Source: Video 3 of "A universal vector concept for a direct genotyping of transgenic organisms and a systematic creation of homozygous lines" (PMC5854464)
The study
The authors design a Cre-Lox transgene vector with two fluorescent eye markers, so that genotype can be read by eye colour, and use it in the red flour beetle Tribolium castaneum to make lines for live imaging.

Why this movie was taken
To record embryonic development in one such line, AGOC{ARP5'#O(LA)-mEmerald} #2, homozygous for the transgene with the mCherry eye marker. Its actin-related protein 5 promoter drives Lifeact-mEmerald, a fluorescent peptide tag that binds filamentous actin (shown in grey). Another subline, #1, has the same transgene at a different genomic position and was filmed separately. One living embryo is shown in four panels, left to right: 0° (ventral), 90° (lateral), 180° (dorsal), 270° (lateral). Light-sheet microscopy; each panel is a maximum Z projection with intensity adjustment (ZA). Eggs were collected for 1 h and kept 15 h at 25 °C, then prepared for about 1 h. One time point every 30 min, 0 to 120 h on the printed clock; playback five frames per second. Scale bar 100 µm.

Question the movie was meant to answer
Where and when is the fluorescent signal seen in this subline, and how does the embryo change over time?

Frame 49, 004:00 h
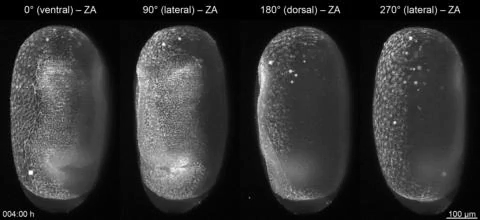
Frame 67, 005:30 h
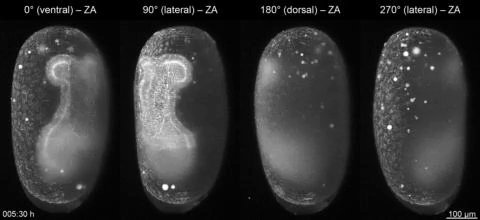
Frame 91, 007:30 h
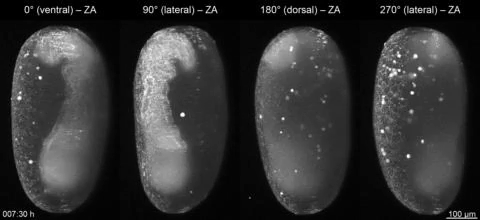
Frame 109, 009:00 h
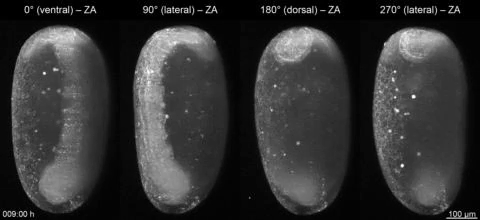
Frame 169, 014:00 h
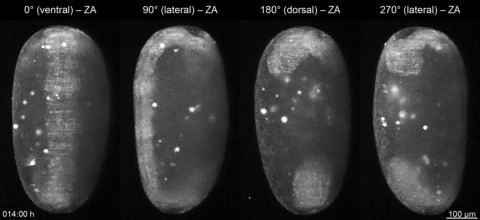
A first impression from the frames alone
The germband turns about the egg's long axis just as the serosal window closes. The frames show the germ rudiment facing mainly the 90° view at 4-7:30 h. By 10-10:30 h its trunk is broad and central at 0° and edge-on at 90°, so it has turned by a large angle in about three hours. Later ventral structures remain around 0°, so the turn is not simply undone. Established knowledge: parts of the Tribolium blastoderm attach to the vitelline envelope through integrin, so tissue can shift relative to the shell. Inference: loss or asymmetry of such attachment, unequal serosal tension, or a chiral tissue flow could turn the embryo when the window shuts. A turn of the whole egg in its mount is the plain alternative.

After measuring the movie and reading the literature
Beetle embryo turns inside its fixed outer membrane
In two of three filmed beetle embryos the body turned about its long axis by very roughly 20 to 40 degrees just after the outer membrane closed over it, while the egg stayed still, a movement already reported and counted in earlier papers.

An early Tribolium embryo is overgrown by the serosa, an outer cell sheet that closes over it through a shrinking window. The first reader saw the germband change its facing around this time and asked whether the embryo turned or the whole egg did.

The missing tests first. The cause was not tested. Serosa tracking is weak, Video 1 could not be measured, and a later return in Video 3 is not resolved.

A turn is measured in two of three embryos. In Video 3, from 8 to 10 h, the near trunk edge in the 0° view and the far edge in the 90° view move the same way in three of four rows, by 10 to 25°. Narrowing alone would move them oppositely. The hindmost row does not agree: its near edge hardly moves, so condensation dominates there. By the trunk midline, from 5.5 h, the change is nearer 40°, but this includes narrowing and sinking. The fast part follows closure.

The egg did not turn. From 4 to 15 h its outlines are stable, and rim marks and a speck outside it stay put. The serosa probably did not turn either. When I turned the next frame artificially by 5°, the 180° strip gave -2 px; the real steps gave -1 to +1 px in eight of eight steps over both movies. The control recovered only about half of the true shift, and nothing in the 0° strip of Video 2, so slow slip cannot be excluded.

Video 2 turns the same way at 13-15 h in four of four rows, about five hours later on its own clock and after its own later window closure. It partly rebounds by 16 h. Its nerve cord holds steady from 54 to 78 h; earlier times were not measurable.

The source paper does not mention the turn. It is well known elsewhere. Hilbrant and colleagues counted longitudinal rotation relative to the serosa in 59% of 69 embryos, up to 90°. Benton described germband and yolk rotating within the serosa. A 2026 dataset lists rotations for sixteen embryos, in both directions.

The relative-motion idea of the first reader is supported; its causes, integrin loss, tension or chirality, are untested, and the mixed directions in the 2026 table argue against strict handedness. That separation from the serosa frees the embryo to turn is inference from published work. What is left as new is only two more examples, so I score it low.

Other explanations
1. Whole egg turning in its mount: against it, fixed outlines, rim marks and outside speck in Video 3; Video 2 has stable outlines only. About 2%. 2. Condensation or one-sided lighting mimicking a turn: it does explain the hindmost row and part of the change before 8 h, but not both edges moving the same way in 3 of 4 and 4 of 4 rows. As sole cause about 5%; as contributor certain. 3. Serosa and germband turning together under the envelope: the 180° strip argues against it, but the tracker is weak and sees one strip; about 5%. 4. Loss of integrin anchoring at the envelope as trigger: not tested; the known anchor is on the anterior blastoderm. 5. Chiral flow: 2 of 2 measured turns share a direction, too few; the 2026 table gives six clockwise, six counter-clockwise and four near 0°, against strict handedness.

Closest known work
Nearest: PMC4786423 (Hilbrant et al. 2016, passages read): 59% of 69 Tribolium embryos rotate longitudinally in early germband extension relative to the serosa, up to 90°, serosal cells having fixed positions under the vitelline membrane, without later reversal, whatever the direction of gravity, with earlier light-sheet data cited. Same phenomenon and stage. What is left as new: only that two more embryos, of these lines, do it. PMC6047830 (Benton 2018, passages read): germband and yolk rotate within the serosa after window closure, cited as previously described. PMC13569860 (2026, passages read): table of sixteen embryos, about 0 to 55° in either direction, and germband rotation after window closure named in the text. PMC6794076 (passages): anterior integrin anchoring. PMC7645651 (searched within): no match for rotation. Munster et al. 2019 and Strobl and Stelzer 2014 were not opened.

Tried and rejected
Withdrawn from my first version: that Video 1 shows no turn. Its automatic edges jumped between serosa and germband (for example +27 to +1° in one hour at rows 105-130, or stuck at +57° at rows 150-175), so it is unresolved. Narrowed: steady nerve cord in Video 2 from 36 h. Repeatable peaks at x 64-68 and 73-79 exist only for 54-78 h; before that the peaks are inconsistent. Narrowed: serosa fixed, because the positive control recovered half or less of an imposed turn. Corrected: Video 2 turns about 5 h later on its clock than Video 3 (13-15 against 8-10 h). Failed: right trunk edge in the 0° view before 10 h, 270° rim mark before 8 h caught yolk bodies, late edges in both movies often fell on the egg outline. No claim on reversal in Video 3 is kept: tissue shifts left at 0° and right at 90° during 30-70 h, which could be flank widening or a partial return.

